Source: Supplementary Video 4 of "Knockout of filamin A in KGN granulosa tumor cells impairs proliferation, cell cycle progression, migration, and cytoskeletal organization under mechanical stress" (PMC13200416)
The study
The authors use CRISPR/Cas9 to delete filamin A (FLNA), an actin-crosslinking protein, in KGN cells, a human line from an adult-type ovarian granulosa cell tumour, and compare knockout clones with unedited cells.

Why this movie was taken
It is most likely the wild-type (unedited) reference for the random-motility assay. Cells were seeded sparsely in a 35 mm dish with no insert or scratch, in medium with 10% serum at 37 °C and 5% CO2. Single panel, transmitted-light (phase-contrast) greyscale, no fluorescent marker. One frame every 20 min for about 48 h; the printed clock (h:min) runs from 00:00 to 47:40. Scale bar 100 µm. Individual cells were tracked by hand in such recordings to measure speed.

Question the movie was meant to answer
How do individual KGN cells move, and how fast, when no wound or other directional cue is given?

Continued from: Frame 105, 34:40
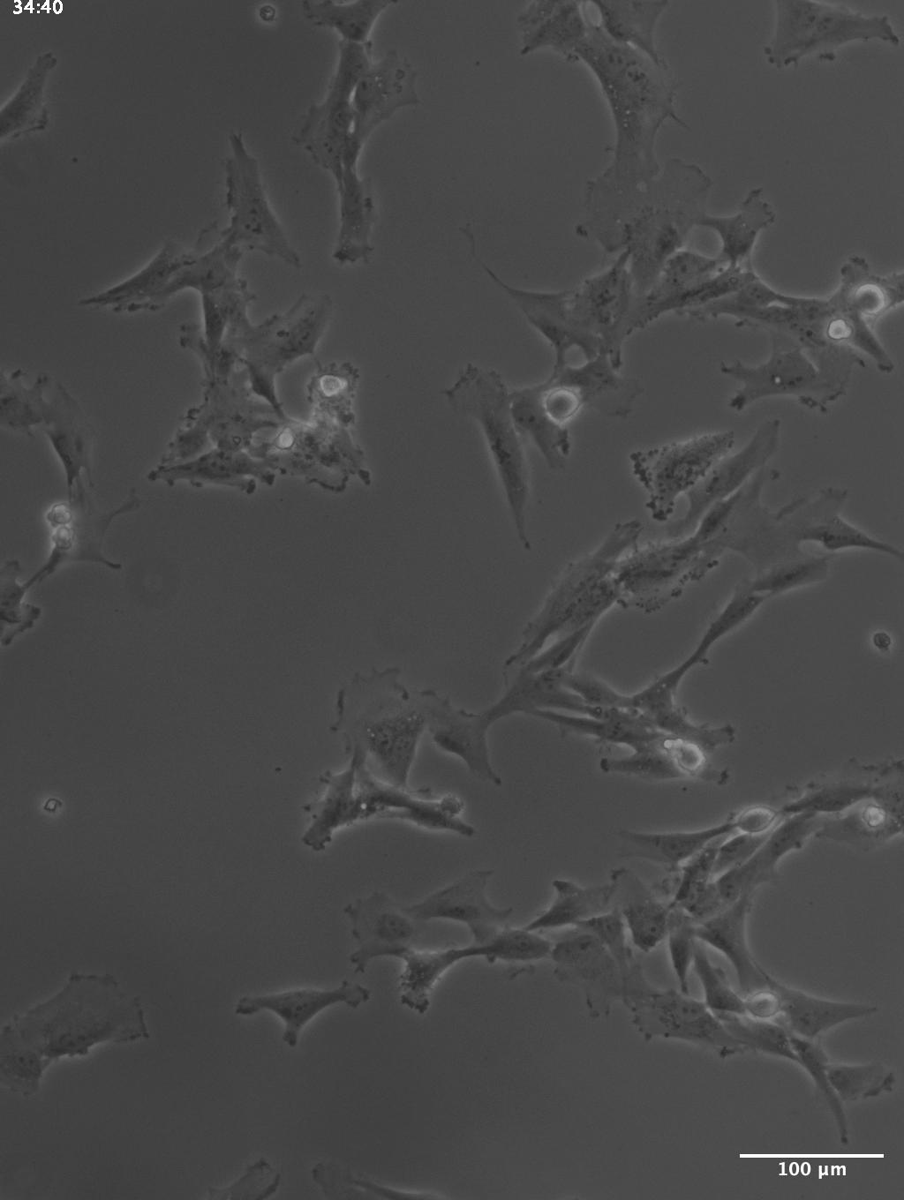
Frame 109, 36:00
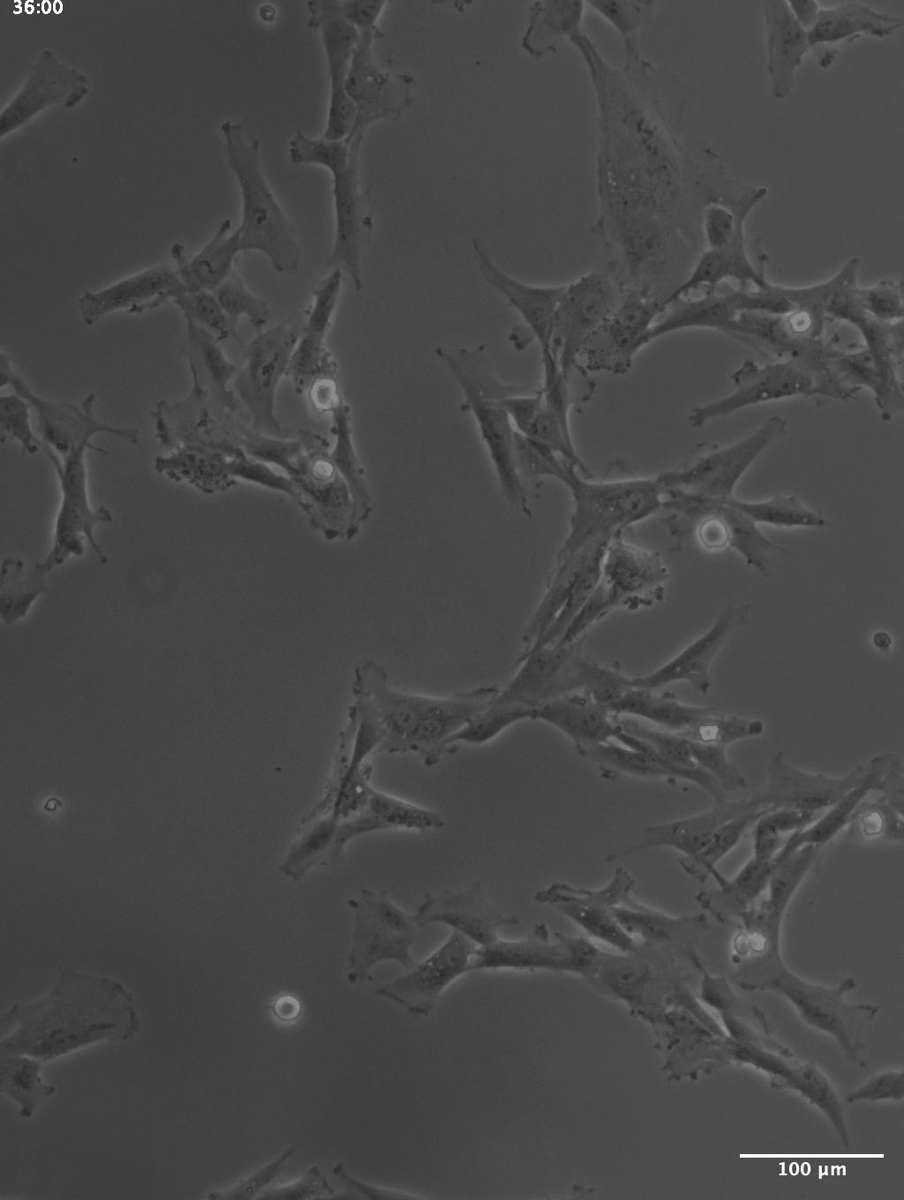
The KGN cells go through a burst of probable divisions while the network is being rebuilt. In the lower cluster, an oval rounded cell at 34:40 is two lobes by 35:00, and the lobes flatten into spread cells by 35:20–35:40. Just below, another cell is spherical at 35:20 and lobed at 36:00, as expected if a contractile actomyosin ring is cleaving it, though blebbing remains possible. The cell that left the arm tip shortens by 35:20 and is a bright sphere by 36:00. With no neighbour touching it, it has probably rounded for mitosis rather than by being pulled loose.

The mid-field cell flagged at 34:40 has flattened by 35:40, and slim cells there now bridge the upper and central chains. Respreading daughters may therefore help rebuild contacts, though I cannot assign each cell's parentage. The blebbed cell at the chain's upper end spreads into a broad disc with an arc-shaped ruffle at 35:00–35:20, so its blebbing lasted about an hour at most and gave way to lamellipodial protrusion. At 36:00 a cell with a beaded rim sits in the same chain; I cannot tell whether it is the same one.

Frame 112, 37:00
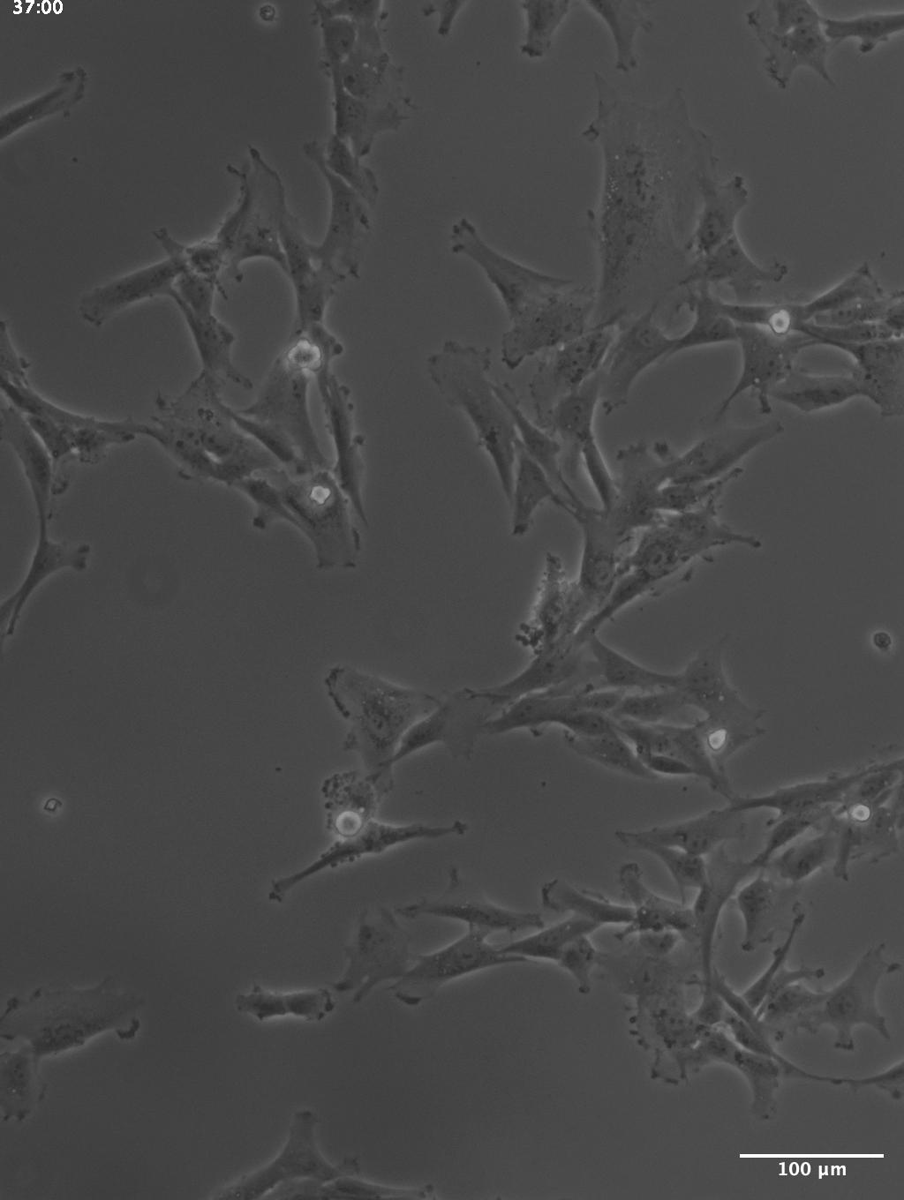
The KGN cells finish one set of roundings as others contract or round up. The isolated sphere is an oval by 36:20, flattens by 36:40, and by 37:00 is a bar with ruffles at both ends. Two daughters pulling apart would explain that shape, but I see no clear boundary, so one respreading bipolar cell remains possible. The lobed cell in the lower cluster gives way to slim spread cells, as expected after division. A separate sphere beside the central cluster, absent at 35:40 and present at 36:00, is replaced by slim cells by 36:20, so rounding can be over in less than 40 min.

Blebbing shifts between neighbours: the beaded chain cell has spread by 36:20, whereas a cell beside it with a ruffled edge at 36:40 is compact and heavily blebbed at 37:00. Transient cortical contraction fits better than lasting damage. A bright rounded body also appears below the mid-left pair by 36:40, with blebs beside it by 37:00; mitosis or retraction could explain it.

Meanwhile the upper-left group opens into a ring that meets the column of cells from above, and by 37:00 a process links it to the left-edge cells.

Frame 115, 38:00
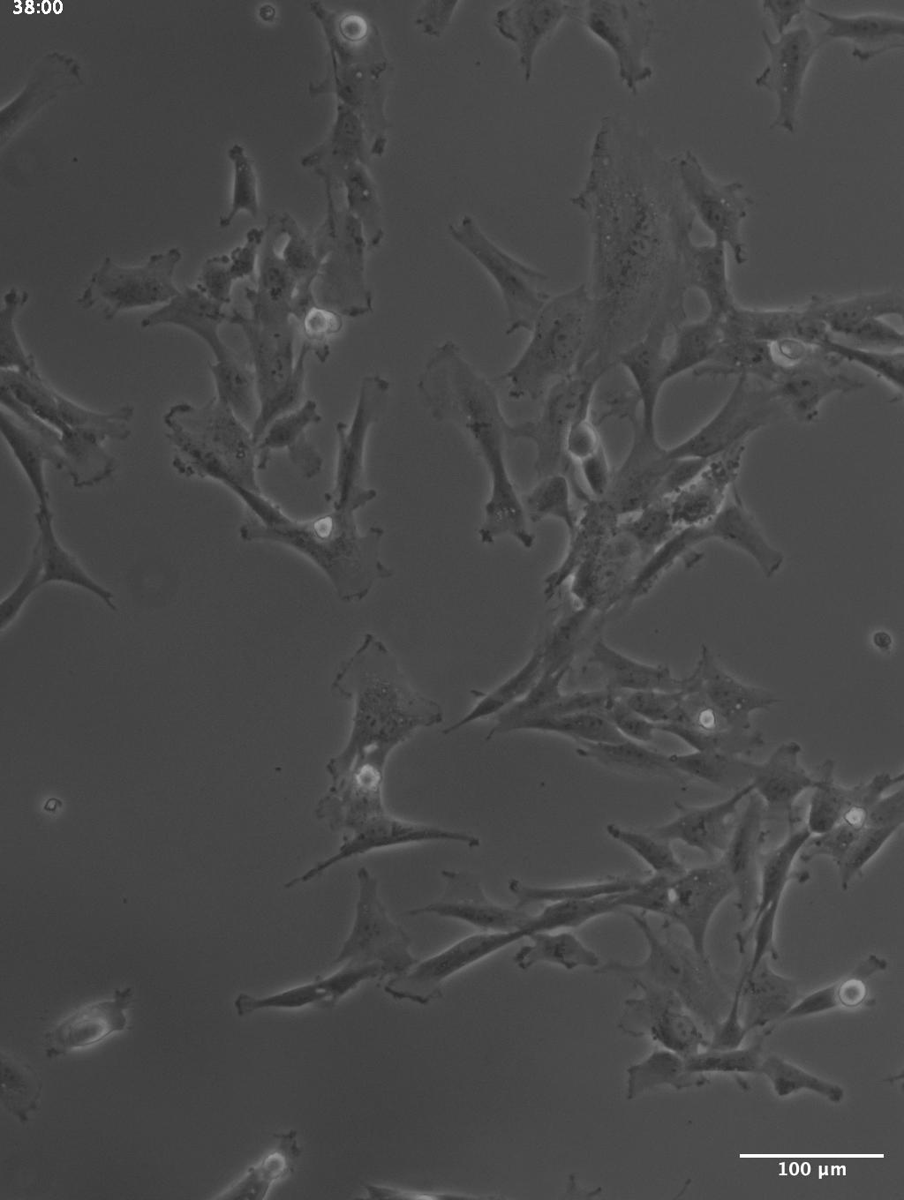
The KGN cells cycle through contraction and respreading quickly enough to remake contacts within the hour. The compact, blebbed chain cell has flattened into the chain by 37:20, while another blebbed cell appears on the central cluster's right side at 38:00. Transient cortical contraction, with membrane briefly pushed out under pressure, still fits. The mid-left pair stays joined to the central chain until 37:40 but has parted by 38:00, leaving a tapered cell at the chain's end, probably still under tension. The upper-left ring loses its link to the left-edge cells by 37:20, then closes up.

Division keeps adding cells. The formerly isolated bar shows a cleft at 37:20 and is two short cells end to end by 37:40, so it was probably a daughter pair, and one rejoins the lower cluster. In the upper-left group a sphere at 37:20 is drawn out and lobed at 37:40 and spread by 38:00. A smooth sphere at lower right from 37:40 and a broad, flat cell at lower left that becomes a bright oval by 38:00 could both be entering mitosis. The mid-left bright body persists while the blebs beside it disappear, so it may be a loose or dying cell, or a daughter slow to respread.

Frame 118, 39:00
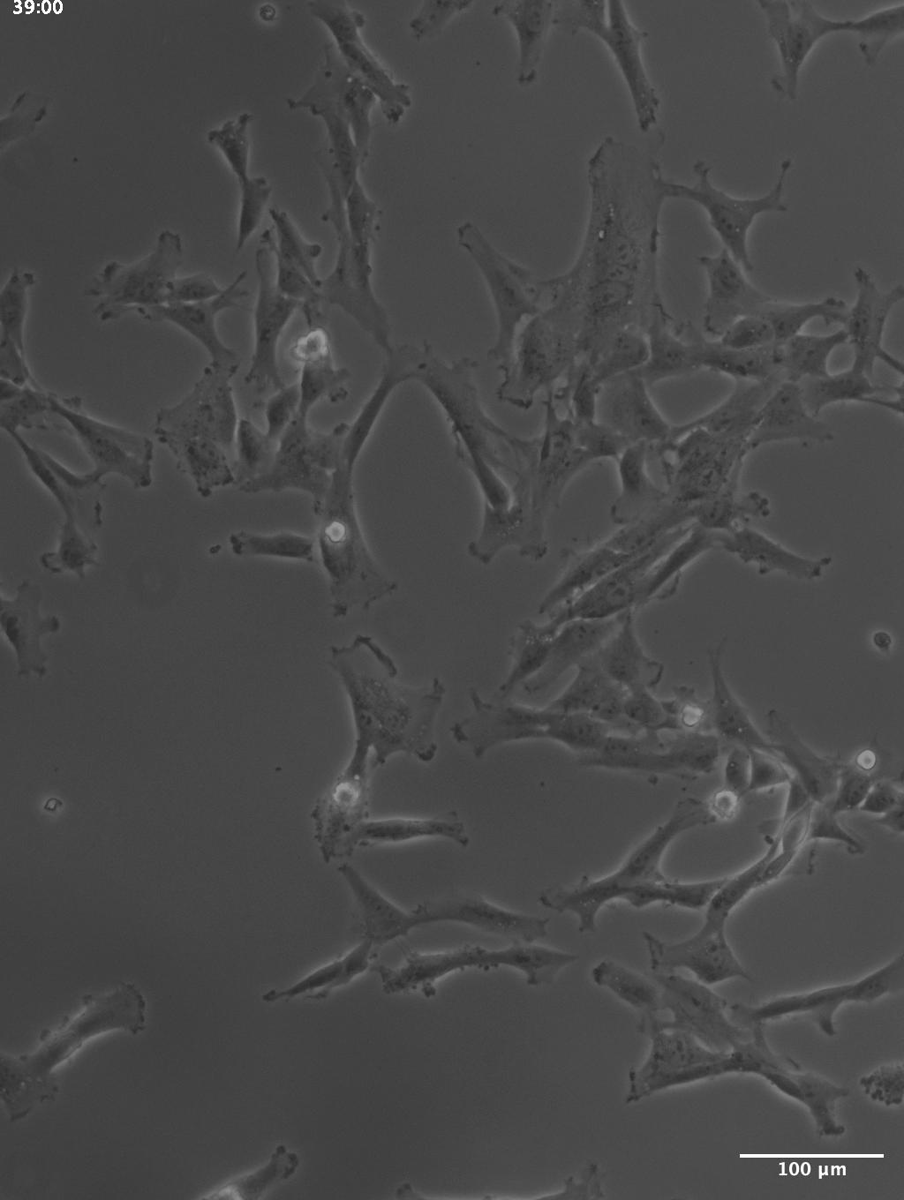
The KGN cells complete one of the clearest probable divisions so far. The lower-left oval cell becomes a smooth sphere by 38:20 and two bright lobes by 38:40, before flattening into an elongated, ruffled bar by 39:00. Cortical myosin probably rounds the cell, then concentrates in a cleavage ring, before renewed adhesion spreads the daughters. I cannot mark their boundary at 39:00, and a neighbour may be included. The smooth sphere at lower right has flattened by 38:20, its outcome unresolved.

Protrusion and tension also keep testing contacts: the upper-left spindle cell touches the mid-field elongated cell at 38:20, separates slightly by 38:40, then rejoins by 39:00, arching across open substrate and joining the upper-left and central groups.

The central blebbed cell flattens by 38:20–38:40. On the lower cluster's left arm, a compact blebbed cell at 38:40 gives way to an elongated, beaded one, so blebbing again looks reversible. The persistent bright bodies on spread cells remain unresolved.

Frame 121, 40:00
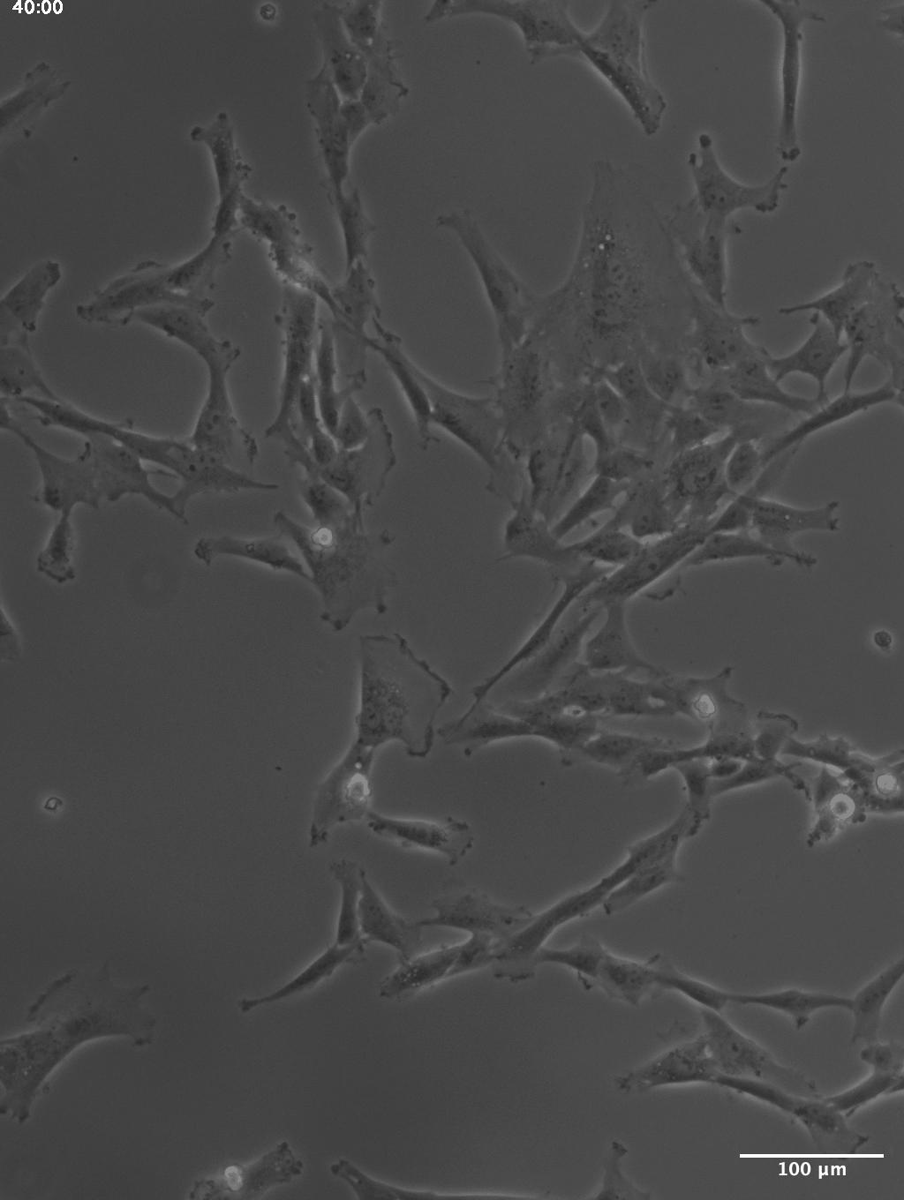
The KGN cells rearrange their lower chains through both attachment and release. The lower cluster's strand meets the lower-right group by 39:40, and by 40:00 thin, stretched cells continue that chain to the edge of the field. Over the same period the loop above opens: its right-hand cell is drawn out by a fine tail at 39:40, then is compact and beaded beside the right cluster at 40:00. Tail release followed by actomyosin recoil probably explains this.

Two neighbouring cells at the loop's top are round at 39:20. A smaller, touching pair is there at 39:40 and gone by 40:00. This could be a division or two cells respreading together. In the upper-left group, a sphere at 39:20 becomes oval, then a long, beaded band by 40:00, as expected if daughters are respreading, though I see no clear cleft.

The long-lived bright body in that group appears to open into a blebbed cell at 39:20 and is gone by 39:40, so it was probably viable and respreading. The arch joining the upper-left and central groups stays closed.

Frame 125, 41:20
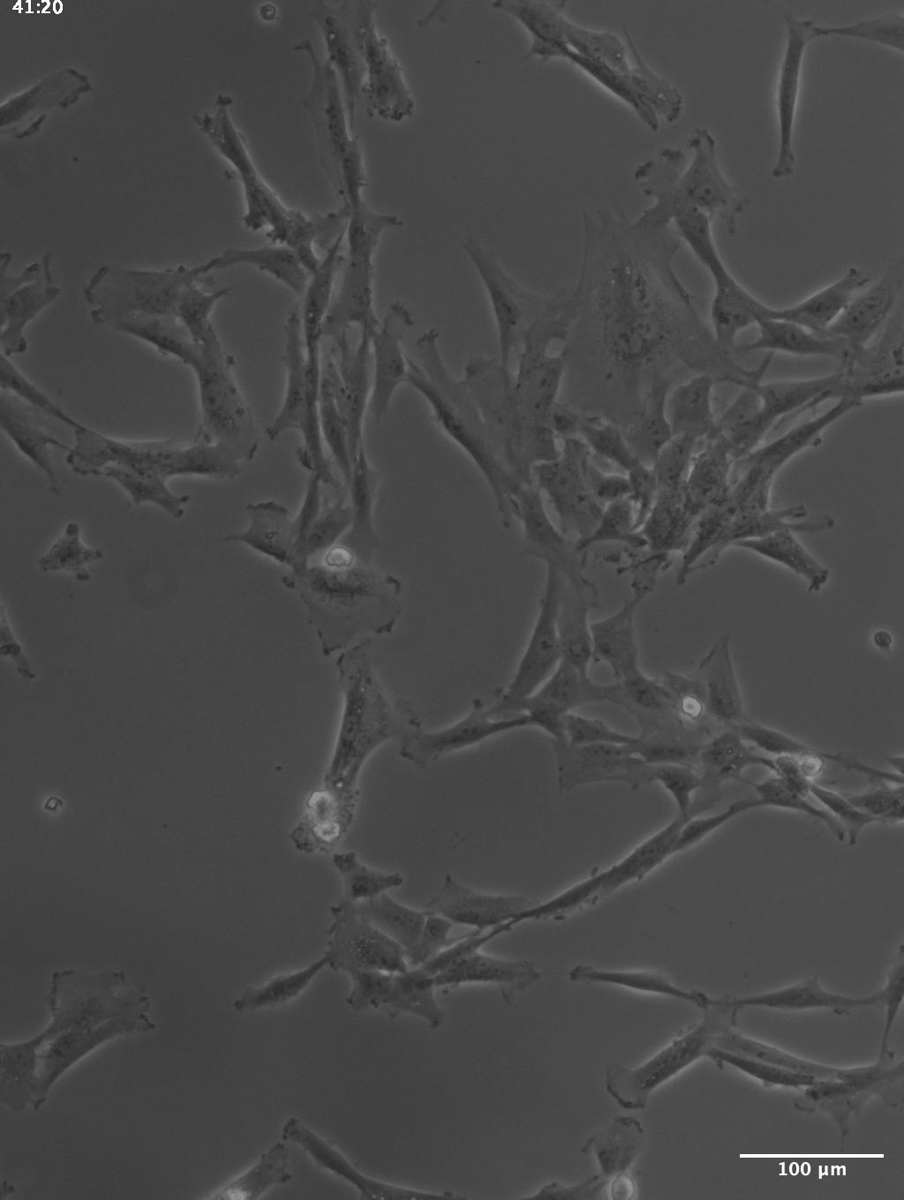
The KGN cells convert a broad contact into a stretched bridge, then reinforce it. By now the central cluster surrounds a second giant cell, which spread down from the top of the field; the first left before 12 h. At 40:00 long cells run together from this cluster into the chain below; by 40:40 a gap has opened and one narrow cell holds the link. The cluster edge draws back with beaded projections, possibly retraction fibres, and by 41:20 a neighbour beside the bridge has stretched upward. Opposing traction probably thins the link while renewed protrusion keeps it from snapping. The same cluster is also held to the upper-left group, where the arch has become a bridge of long, taut cells.

Protrusion also cycles quickly. The mid-left cell's ruffled front collapses by 40:40, spreads again by 41:00, and the chain's tip, compact and blebbed at 40:40, extends to touch it. Below that cell, the ruffled bar disappears as a second round body appears beside the old one at 40:20. The bar has probably contracted and rounded up; the pair persists through 41:20, so division is not established.

Elsewhere, the lower chain has parted by 41:20, while its upper arm reaches the right cluster.

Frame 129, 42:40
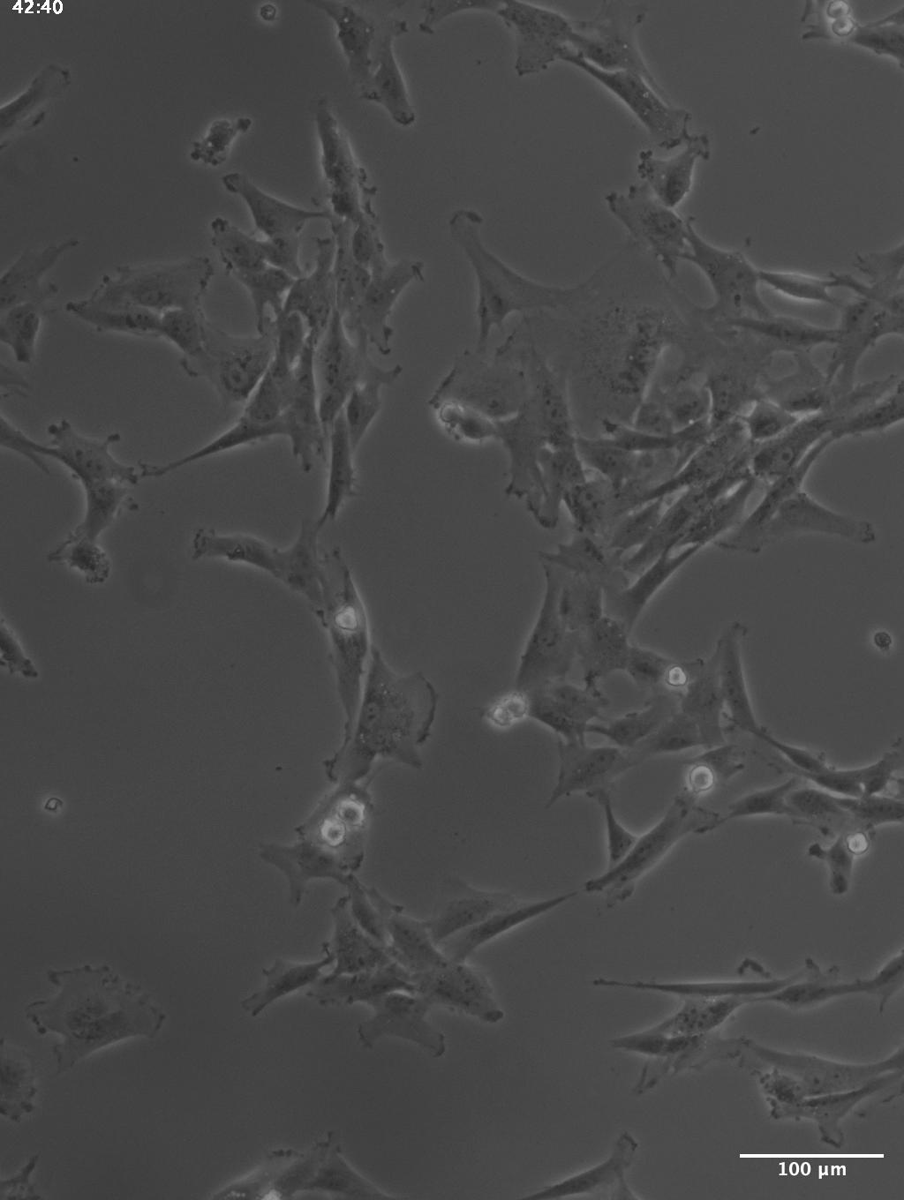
The KGN cells show how rounding goes with the loss of network links, twice within an hour. The long cell bridging the upper-left group to the giant cell's cluster thins to a thread at its upper end by 41:40; by 42:00 the link is gone and a smooth sphere sits on the cluster edge. It is still round at 42:20, then a bright lobe beside an elongated body by 42:40, as expected of respreading daughters, though blebbing could contribute. The second break is at the spindle cell bridging the central chain to the mid-left granular cell: it shortens and brightens by 42:00, is a smooth sphere that has let go of the left cell by 42:20, and is bright and lobed by 42:40. Mitotic loss of adhesion and rising cortical tension would explain both, but interphase cells that lose adhesion can round in a similar way (PMC10165398), so which came first at the upper bridge is uncertain.

Other links are replaced as they fail. The stretched tether below the giant cell's cluster gives way on its left by 42:40, while a spindle cell farther right reaches the lower chain. Mid-left, the gap between the ruffled and granular cells closes by 41:40. The mid-left bright pair persists above spread cells, so division there looks unlikely.

